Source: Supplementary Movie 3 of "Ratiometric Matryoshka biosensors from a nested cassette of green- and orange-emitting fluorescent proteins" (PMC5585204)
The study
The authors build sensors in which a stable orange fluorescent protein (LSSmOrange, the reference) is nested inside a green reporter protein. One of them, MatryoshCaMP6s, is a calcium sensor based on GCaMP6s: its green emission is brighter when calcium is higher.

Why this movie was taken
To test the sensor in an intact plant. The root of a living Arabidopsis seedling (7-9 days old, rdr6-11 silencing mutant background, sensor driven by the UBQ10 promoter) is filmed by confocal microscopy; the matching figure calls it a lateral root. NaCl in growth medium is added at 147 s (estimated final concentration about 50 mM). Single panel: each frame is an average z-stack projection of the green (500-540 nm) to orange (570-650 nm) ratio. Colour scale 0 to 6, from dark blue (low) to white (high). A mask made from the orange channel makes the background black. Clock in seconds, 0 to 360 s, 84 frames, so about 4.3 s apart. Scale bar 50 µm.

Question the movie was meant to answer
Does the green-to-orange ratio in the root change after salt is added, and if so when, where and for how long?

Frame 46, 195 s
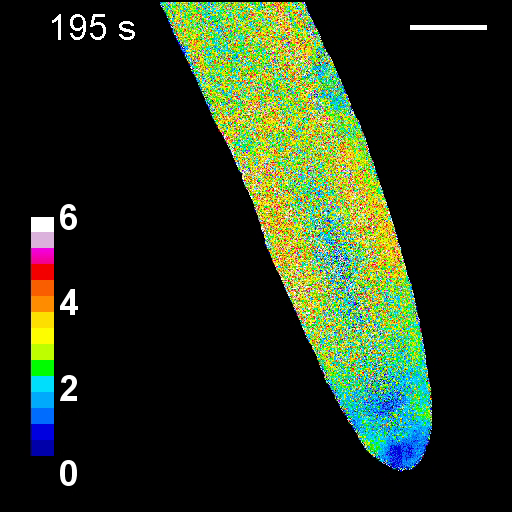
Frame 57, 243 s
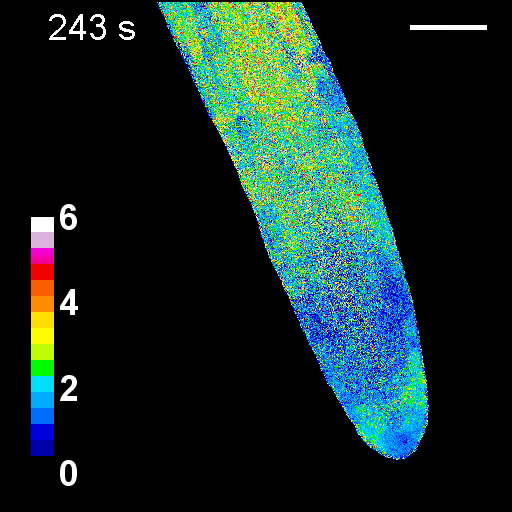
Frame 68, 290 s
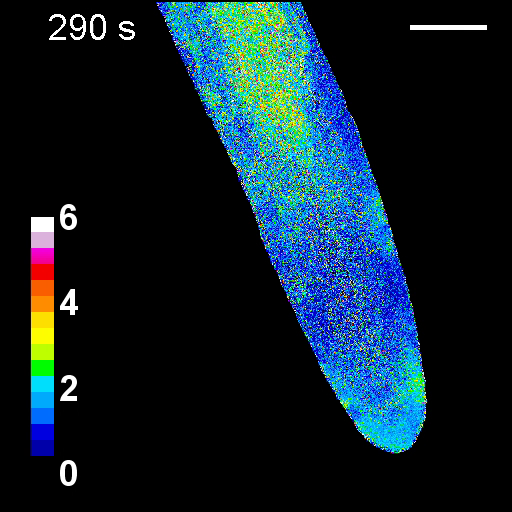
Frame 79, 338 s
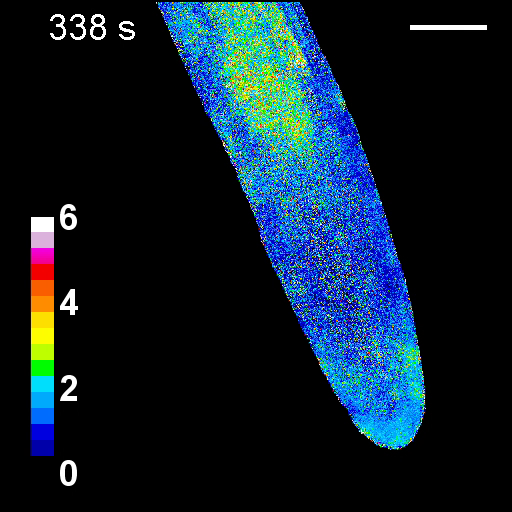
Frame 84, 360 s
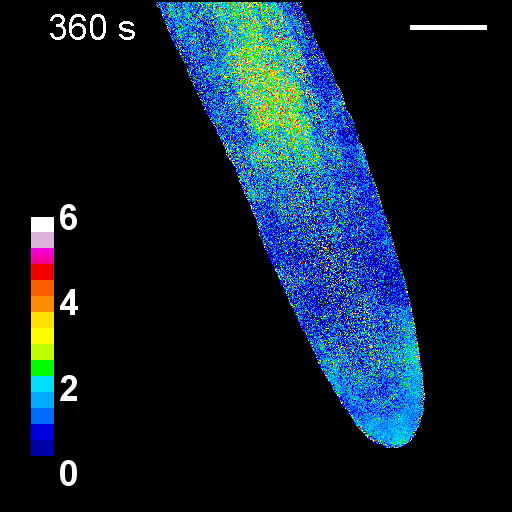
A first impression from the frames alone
Salt inverts the radial pattern: flanks were higher before, the interior is higher afterwards. The frames show flanks above the midline before salt and at 156 s. From about 243 s a central column stays high while both flanks fall, and the inversion is still present at 360 s. Established knowledge: GCaMP-type green emission also rises with pH, and notes cite more alkaline vasculature in salt-treated roots. Inference: inner tissue may sustain calcium entry while outer cells clear, or inner alkalinization may lift the ratio. In an average z projection the midline can also contain surface cells facing the objective, so 'interior' is not proven.

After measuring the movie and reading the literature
After salt, root flanks dim, midline stays bright
In one root, the older part had a calcium-sensor ratio that was higher at its edges before salt and higher along its midline afterwards, mainly because the edges fell below their starting level while the midline did not.

One root was tested, and the controls that would name the cause are absent: no calcium-insensitive sensor, no mock addition with the sensor, no separate z slices. What follows is therefore a firm pattern with an inferred cause.

In the older part of this lateral root the ratio was higher at the flanks before salt and higher over the midline afterwards. Centre minus flank changed sign in 3 of 3 row bands, for example from -0.58 to +1.14 in rows 80-120. The change came at 182-221 s, before the 243 s given by the first reader. The pre-salt order was uneven: the left flank began level with the centre in the upper two bands.

The larger change is outside. Flank green fell to about half its starting value in 3 of 3 bands. Centre green ended above its start in 2 of 3 bands and slightly below it in the third, where the ratio gain comes from falling orange. So the midline is better described as not falling than as rising. Near the end, 7 of 8 midline spots rose again, against 1 of 4 flank spots, and that one slightly; these spots were chosen by hand after seeing the column.

Low orange does not explain the pattern. A shift of position or optical section at salt addition remains possible, since the orange image matches poorly across it. After about 200 s drift is 4 px or less, and about 60-70% of the swing in rows 40-140 comes after 195 s. By eye, flank protoplasts round and leave their walls, so osmotic shock is probable there; but orange fell far less than green.

I favour different recovery rates among layers, with calcium as the main cause at about 55%. An outside-to-inside calcium order after NaCl is published. Against it, an endodermis line showed no NaCl transient, and medium alone can raise calcium. Cytosolic pH is the main rival, because salt also inverts its radial pattern, though at higher salt and longer exposure. A reviewer asked for the control that would decide this; the paper argues instead.

The source paper shows the pattern in Fig. 3d but plots whole-field means and reports a return to baseline. In rows 80-120 that hides flanks 46% below and a centre 36% above their start. Per-layer traces from the existing z stacks of all three seedlings would test depth and repeatability; a calcium-insensitive Matryoshka would test pH.

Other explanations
1. Cytosolic pH as main cause, about 25%. For: salt inverts the radial pH pattern and the sensor responds to pH. Against: that inversion was seen at 100-150 mM and on longer exposure, and at 50 mM was not clear in wild type; the fast pH rise takes 2-3 min. Flank acidification could add to the undershoot. Not tested here. 2. Plasmolysis thinning the flank, sole cause about 10%, contributor likely. Against as sole cause: rows 80-120 flank orange falls 14% and green 51%; about 10% green bleed-through would account for most of that orange fall. 3. Change of position or optical section, about 10%. Orange matches poorly across salt (r 0.53, shift 19 px), so this is not excluded for the early part, including the 182 s sign change. From about 200 s to the end drift is 4 px or less (r 0.94 falling to 0.81), and about 60-70% of the swing in rows 40-140 comes after 195 s. 4. Weak orange or noise, under 3%: late centre orange is similar to or above flank orange in 3 of 3 bands. 5. Photobleaching, under 5%: it may lower orange, but does not give opposite green changes. 6. Response to medium addition rather than salt: not tested with the sensor; the paper's minus-sensor control cannot exclude it. 7. Surface cells facing the objective: about 45%; this changes the anatomy, not the pattern.

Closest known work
Nearest: PMC9871814 (opened in passages), GCaMP3 primary roots, 100 mM NaCl: signal goes from epidermis through cortex and endodermis to stele and leaves the first-stimulated cells, within 180 s. Left as new: reversal of a resting radial gradient, flank undershoot and a persisting midline in a lateral root, in the passages I read. PMC9960406 (opened in passages): salt inverts the radial cytosolic pH pattern; it also describes a sodium-sensing niche in early differentiation zone cells. Differs: pH sensor, longer exposure, 100 mM or more. PMC7503278 (opened in passages): cell-type GCaMP3; NaCl transients in the cell-targeted lines except endodermis, which argues partly against an endodermal source. Kiegle et al. 2000 is a recalled lead, not read.

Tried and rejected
Brightfield template tracking rounded away sub-pixel motion after about 195 s; orange-image matching replaced it. One kymograph script failed on an array bound and was rerun. Pale violet and magenta palette steps were dropped in most measurements because compression mixes colours into them, which trims the highest values. Ten searches gave no paper showing this inversion. No calls remain for a per-cell count or a bleed-through-corrected ratio.

